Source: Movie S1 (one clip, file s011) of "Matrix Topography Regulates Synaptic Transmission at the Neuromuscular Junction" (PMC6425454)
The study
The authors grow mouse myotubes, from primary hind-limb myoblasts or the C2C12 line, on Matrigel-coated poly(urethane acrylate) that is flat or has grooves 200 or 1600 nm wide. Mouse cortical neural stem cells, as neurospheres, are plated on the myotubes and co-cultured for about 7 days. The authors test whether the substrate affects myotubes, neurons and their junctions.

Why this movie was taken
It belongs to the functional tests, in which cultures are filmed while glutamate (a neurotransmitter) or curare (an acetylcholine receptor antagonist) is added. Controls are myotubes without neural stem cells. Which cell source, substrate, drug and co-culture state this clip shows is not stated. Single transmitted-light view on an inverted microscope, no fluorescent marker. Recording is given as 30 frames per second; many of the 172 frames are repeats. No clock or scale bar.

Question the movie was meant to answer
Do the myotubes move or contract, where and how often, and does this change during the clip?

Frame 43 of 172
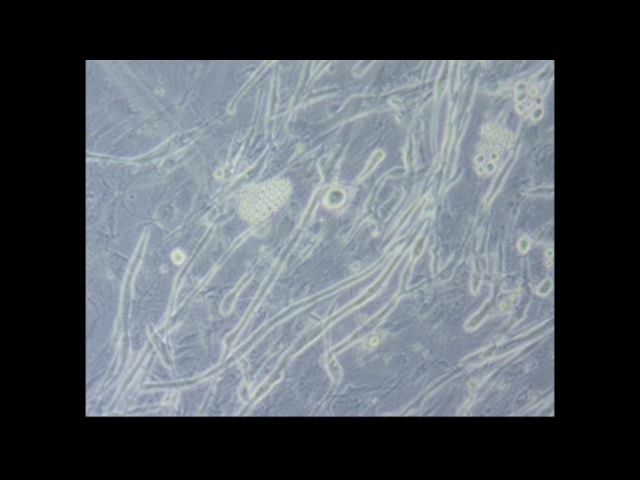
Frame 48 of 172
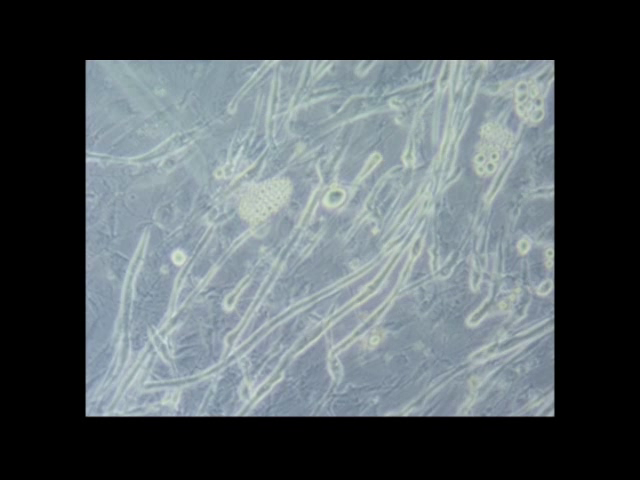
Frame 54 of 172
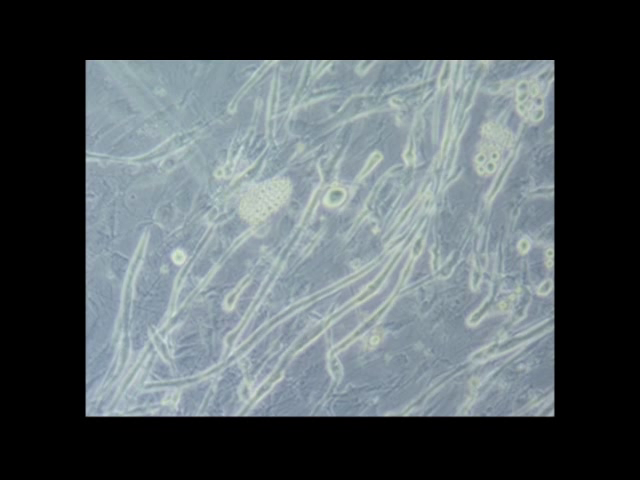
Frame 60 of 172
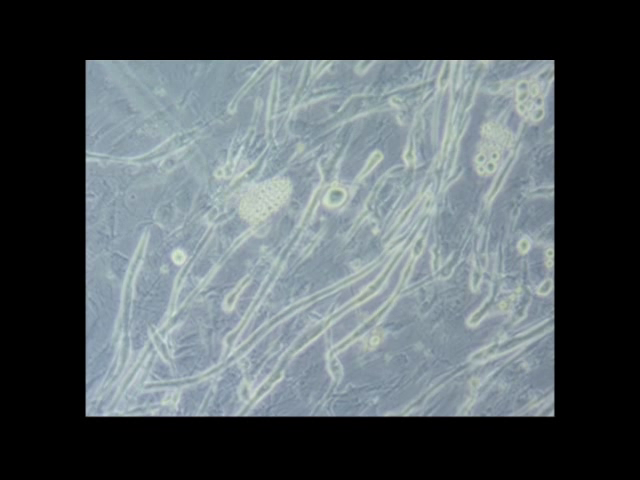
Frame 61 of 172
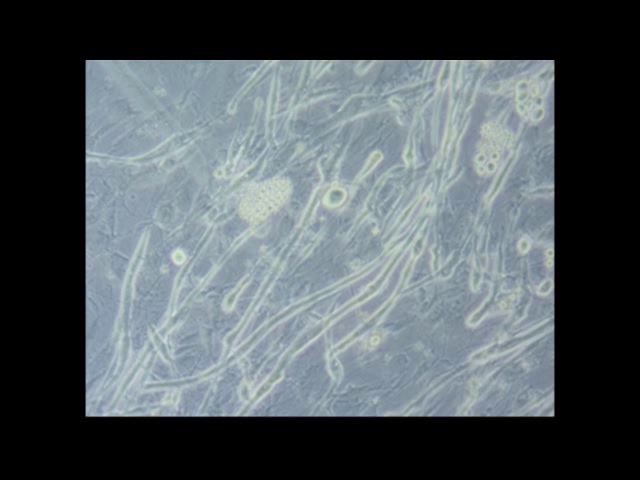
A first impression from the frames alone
Myotubes that had fired out of step contract together while the whole field brightens unevenly. Seen: between frames 43 and 48 tubes with separate earlier twitches shorten in one picture interval, with tips drawn along their own shafts in different directions, so this is not stage drift. Bare areas brighten unevenly at the same time and the change then fades, with small particles drifting over the cells. Known: agonists, electrical coupling, common nerve input and mechanical stimulation can each synchronize myotubes. Inference: fluid reaching the dish is the simplest shared trigger. It could act by its content or by the mechanical disturbance itself, for example through stretch-activated channels. If mechanical, addition of solution alone would mimic a transmitter response in this assay.

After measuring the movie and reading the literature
Curare clips: muscle contracts once, then falls quiet
In 4 of 4 opened clips that we matched to the paper's curare (muscle-blocking drug) tests with nerve cells present, the muscle cells contract over much of the field within about 2 seconds of signs of fluid addition and then become almost still; the cause is untested.

No vehicle control, no curare on active myotubes without nerve cells and no receptor pre-block exist in the files opened, so the cause is untested.

What is seen is solid. At frame 48 (1.6 s) about 43% of the field moves more than a pixel between two pictures, against 1-8% before. Tubes move in different directions while droplets and bare substrate hardly move; a rigid shift explains almost nothing. The field brightens unevenly in the same picture. 'Out of step' is only partly right: the bundle and one tip had often twitched together.

The first reader missed the sequel. From 2.3 s at most 0.2% of the field moves between pictures, while tubes partly relax. File order, length and event time match Fig. 8E flat: C2C12 cells given curare, arrow at 1.3 s, 100% bar at 1.6 s. The largest contraction therefore follows a drug expected to prevent contraction. The paper plots this but discusses only inhibition.

It repeats in 3 of 3 other clips assigned to curare co-culture. s012 contracts from lower left to top right over about a second. s005 shortens over most of the field and stays short. s013 shows a splash, then a rigid jump, then contraction about a second later. In the one glutamate clip opened there is no wave and twitching continues. Two curare and five glutamate co-culture clips remain unopened.

The reader proposed fluid arrival, acting by content or by force. Four of four jolts, in three clips, gave no immediate contraction, which weakens force; delayed effects and shear remain possible. Content is favoured (about 63%), with curare agonism only about 38%. I recall partial agonism at embryonic-type receptors, but the papers opened call tubocurarine an antagonist, one of them a desensitizing one, and the nearest co-culture study reports an immediate halt.

Against this reading: in s012 one quadrant moved before it brightened; s013 was nearly still beforehand; small motion outlasted the wave in s012 and s005; two unopened glutamate panels also show a 100% bar after the arrow, and one curare panel shows none. The paper's bars agree in time with my waves in 1 of 4 panels. In Fig. 8E 1600 nm the 100% bar falls on the rigid jump, which may be stage motion scored as contraction.

Decisive test: vehicle, curare, and curare after alpha-bungarotoxin on active myotubes with and without nerve cells, filmed at full rate with calcium imaging.

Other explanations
Mechanical disturbance or stretch-activated channels, about 15%. For: contraction follows addition in all 4 curare clips; in the main clip it coincides with fluid arrival; a delayed response to the jolt (1.1 s in s013, 1.6 s in s005) or local shear is not excluded. Against: 4 of 4 jolts gave no immediate contraction and the two in s008 gave none at all.
Vehicle effect, about 25%. For: would also follow the fluid and could leave tubes shortened, as in s005. Against: no wave in the one glutamate clip opened, but its vehicle and volume may differ. Not testable here.
Common nerve drive or electrical coupling, about 12%. For: the aneural control is silent; motion in part of s012 led the brightening, as spread through tissue would. Against: curare should block cholinergic nerve drive, and all four waves fall close to addition.
Refraction by mixing fluid, under 5% as main cause. Against: main-clip tubes move in different directions while droplets and bare areas barely move; shortening persists in s005 after brightness is stable.
Chance spontaneous contraction or a stage/exposure artefact, about 5%. Against: rigid registration and quadrant brightness; four of four timing.

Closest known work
Nearest opened: PMC7599749, nerve-muscle co-culture filmed with 8 uM tubocurarine and 400 uM glutamate. Same: curare stops movement. Differs: reports an immediate halt, and the passages read mention no initial contraction. What is left as new: contraction before quiet, seen in 4 of 4 opened clips assigned to curare co-culture.
PMC10235084 (opened): calls d-tubocurarine a 'desensitizing antagonist'; structures, no contraction; it also stresses potent antagonism, which does not support agonism.
PMC6319706 (opened): d-tubocurarine described as an antagonist of fetal and adult muscle receptors; no activation in the passages read, so it counts mildly against agonism.
PMC6425454 (source, opened): plots bars, discusses inhibition only.
PMC6444989, PMC6516829, PMC7506097: search results only.
Recalled, searched for and not found: patch-clamp work on partial agonism of tubocurarine in rat myotubes; curare depolarizing embryonic muscle. Because of that recalled work I rate this a new case of a known kind, not a new mechanism.

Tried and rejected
Rejected: global stage drift as the cause of the main event; global exposure change; an immediate response to a jolt, 0 of 4 jolts; image refraction as main cause.
Tried without result: s023 as a control. It shows no motion at any optical change (fraction >0.5 px at most 0.001), and an imposed 1.5 px regional shift was detected (0.19), but the culture has no baseline activity, and 0.67 s averaging would blur brief twitches.
Not possible: ordering brightness and contraction within frame 48.
Dropped from the first draft: that contraction moves with the drug front in general (traceable in 1 of 4, with one quadrant out of order), and that all post-arrow 100% bars are this event (1 of 4 agrees in time).

